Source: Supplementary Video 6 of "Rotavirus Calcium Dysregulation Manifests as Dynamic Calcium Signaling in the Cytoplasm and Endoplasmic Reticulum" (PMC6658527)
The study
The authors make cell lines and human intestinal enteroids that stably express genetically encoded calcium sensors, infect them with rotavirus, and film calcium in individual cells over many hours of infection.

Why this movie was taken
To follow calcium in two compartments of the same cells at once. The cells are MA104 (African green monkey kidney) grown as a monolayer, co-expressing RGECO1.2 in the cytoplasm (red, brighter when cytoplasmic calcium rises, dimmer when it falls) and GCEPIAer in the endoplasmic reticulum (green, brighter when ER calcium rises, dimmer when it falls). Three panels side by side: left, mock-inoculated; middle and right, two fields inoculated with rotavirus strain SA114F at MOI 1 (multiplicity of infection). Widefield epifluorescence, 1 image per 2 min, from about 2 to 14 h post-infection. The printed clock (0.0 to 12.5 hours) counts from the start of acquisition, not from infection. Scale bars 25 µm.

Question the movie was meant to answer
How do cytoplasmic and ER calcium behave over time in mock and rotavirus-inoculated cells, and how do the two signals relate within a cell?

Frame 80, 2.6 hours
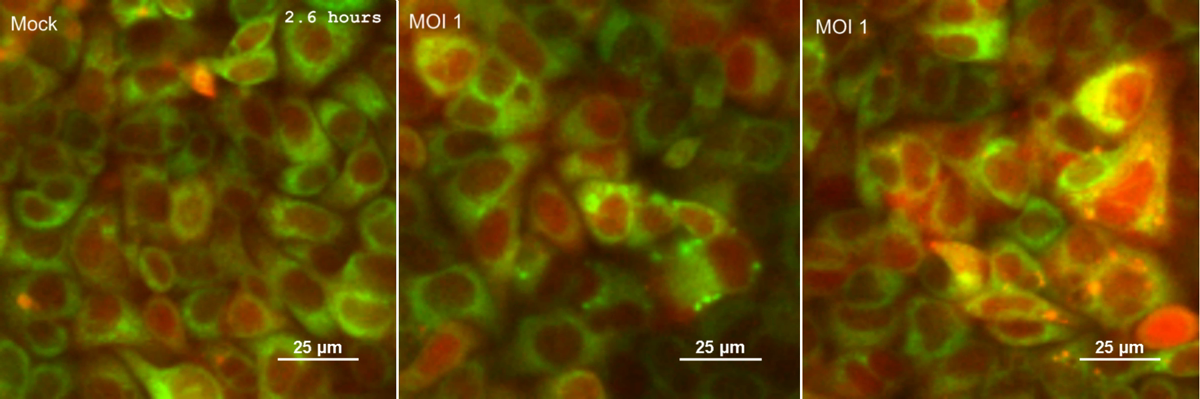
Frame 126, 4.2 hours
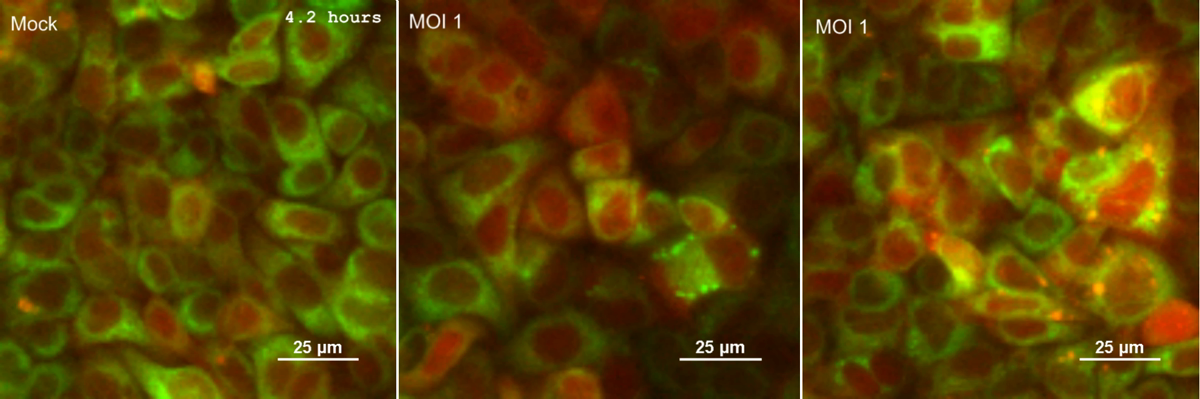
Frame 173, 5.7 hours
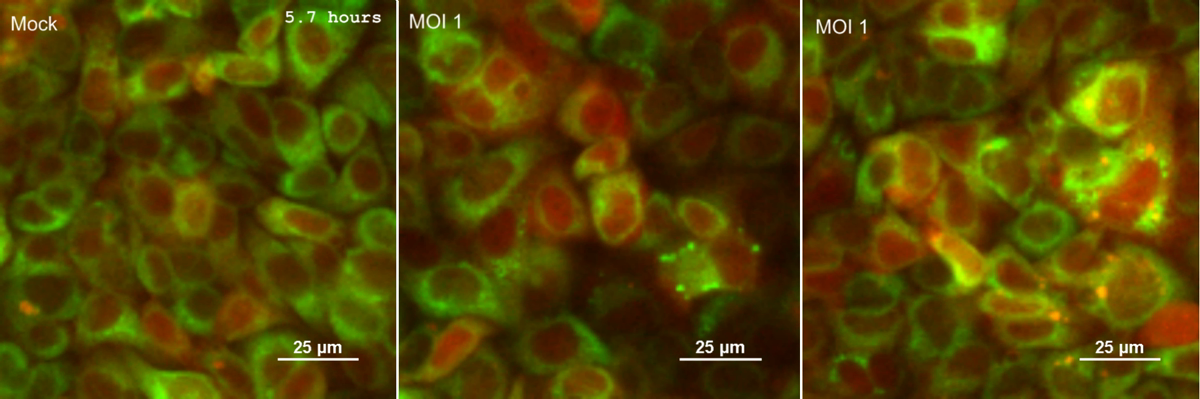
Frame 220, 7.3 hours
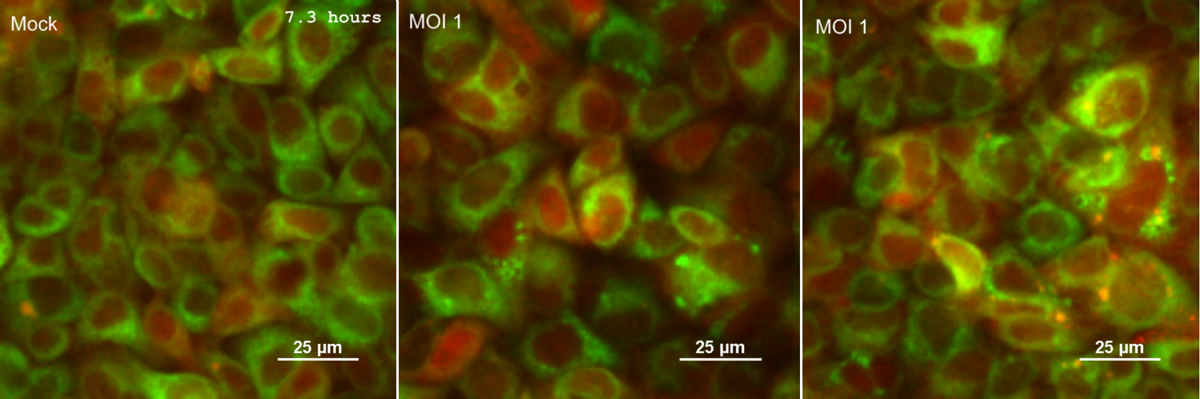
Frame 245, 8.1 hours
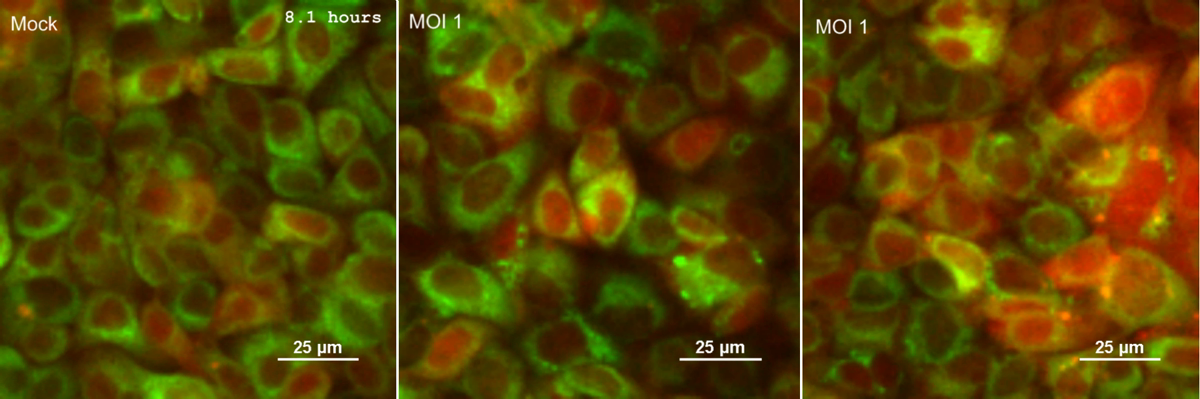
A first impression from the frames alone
Spread-out ER signal gives way to clumps, then hollow rings and bead rows, starting earlier than the notes say. Seen: the cell starts with smooth, strong GCEPIAer. Its cytoplasm is already grainy next to the nucleus at frames 76-86 (about 4.5-5 h post-infection). Beads line the far side of the nucleus by about frame 126, and rings with dark centres are clear at frames 205-248. They persist to the end in slightly rearranged form. Known: rotavirus viroplasms become surrounded by NSP4-containing ER-derived membranes. Inference: this would be a live, unlabelled readout of ER remodelling that begins while the diffuse store signal falls and before this field's large shared calcium events. ER stress vesiculation, or sensor aggregation from high expression, could look alike.

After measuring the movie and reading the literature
ER sensor gathers into rings during rotavirus infection
In one strongly labelled cell in a virus-inoculated field, the calcium sensor inside the endoplasmic reticulum changes from an even spread into beads and then hollow rings. The source paper already reports this change as membrane around virus factories, but here it starts some hours earlier than in the paper's example cell.

Rotavirus builds its particles in cytoplasmic viroplasms, which become wrapped in membrane derived from the ER. A sensor held in the ER lumen should therefore change shape as well as brightness. The first reader saw that in one large, bright cell, and the pixels agree: smooth green cytoplasm becomes clumps and a row of beads, then rings with dark centres that last to the end.

The tests that would settle the cause, viral staining of this cell and a calcium-insensitive ER marker, cannot be run on the movie. What is seen is a change of shape; that it marks viroplasms is inferred.

The change is more than fading background. Fine-scale contrast at the nuclear rim doubles between frames 76 and 173. None of 330 same-sized mock tiles shows even half the target's rise by frames 160-232, although 6 reach half of it later. Sustained onset falls at frames 110-148, about 5.6-7 hours after infection; the grain at frames 76-86 is suggestive only.

The best explanation is the paper's own: ER-derived membranes around viroplasms. The paper describes this redistribution, shows it in Fig 7D and Video 7, and stains viroplasms for NSP2. Video 7 repeats it, with blob counts rising in all four fields and at least five ring-forming cells by eye. Most cells in the present inoculated fields form no visible rings, and one carries solid puncta from the first frame, so aggregation remains a caution.

What remains is timing. Fig 7D shows rings at 13 hours, after a nadir at 10.7; here beads appear several hours sooner. That is not surprising: the paper notes variable onset of calcium release, and NSP2-stained viroplasms are known from 2 hours.

Order is the more interesting claim, and it came out weak. In this one cell the first green dip above 10% is at frame 151, about an hour after the beads, and the first clear cytoplasmic spike at frame 193. But diffuse green had already lost a quarter by frame 60; a bright neighbour held steady, while a bright mock region lost as much. Smaller early dips occur in mock too, and red saturation hides early spikes. In Video 7, 6 of 8 windows show a dip before ring onset and 2 do not. The second cluster in the main movie forms rings after field-wide dips.

The observation is real and the general reading sound, but the phenomenon is in the source paper. The early timing is an unreported single-cell detail, not a demonstrated exception to the paper's order.

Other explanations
1. ER vesiculation from stress or damage, without viroplasms. For: large cell with a folded or lobed nucleus that shrinks late; no viral stain. Against: dark-centred rings like the paper's NSP2-positive ones, and a sensor that still responds to calcium. About 8%.
2. Sensor aggregation from high expression. For: one middle-field cell has solid puncta from frame 1 (~2 hpi), so puncta alone are not diagnostic. Against: the target starts smooth and forms rings; six bright mock tiles keep blob p99 at or below 0.045. About 5%.
3. Unmasking, focus drift or saturation. Against: absolute contrast doubles; green is saturated in only 0.4% of the area at frame 1. About 2%.
4. For the timing claim: beads truly precede ER calcium loss. Against: slow loss comes first; in 6 of 8 Video 7 windows the first 3% dip precedes blob onset. For: in 2 of 8 windows blobs come first (upper-left 7.8 vs 8.4 h; lower-right 4.9 vs 6.6 h), though the lower-right count falls again and is not a clear ring former. Caveat both ways: some 3% dips are shared across the field (about 4.1 and 8.4 h), and a 3% dip was common in mock tiles of the main movie.

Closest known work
- PMC6658527 (source; opened; nearest): same sensor, cells, virus and rings, with NSP2 identity. Left as new: only this cell's earlier onset and its bead stage before the first large dip.
- PMC3009706 (opened): NSP2-stained viroplasms from 2 hpi in MA104 with strain RRV, followed to 8 hpi; fixed cells. Makes 5.6-7 hpi unsurprising.
- PMC6692110 (opened): layered viroplasms at 6 hpi with VP7 outermost; similar layering at 3 hpi (data not shown). Fixed cells, no calcium.
- PMC10790754 (opened in part): states that autophagosome membranes carry NSP4 and VP7 out of the ER to viroplasm-associated compartments.
- PMC3528557 and PMC6912103 could not be opened.

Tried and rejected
- A local-maximum puncta count gave 130-210 in mock and mostly marked nuclear rims; discarded. A curvature-based blob measure that finds the known puncta cell and Video 7 rings replaced it.
- My first draft put the first ER dip at frames 193-194. The same detector as in Video 7 finds a dip above 10% at frame 151, so the lead of beads over dips was cut from about 2.5 h to about 1 h.
- Middle-field cluster: rings by eye at frames 140-151, sustained contrast onset 162, after field-wide green dips around 115-142; against beads before calcium events.
- Early solid puncta in the middle field, and orange (red-positive) beads in the target, were not counted as ER rings.

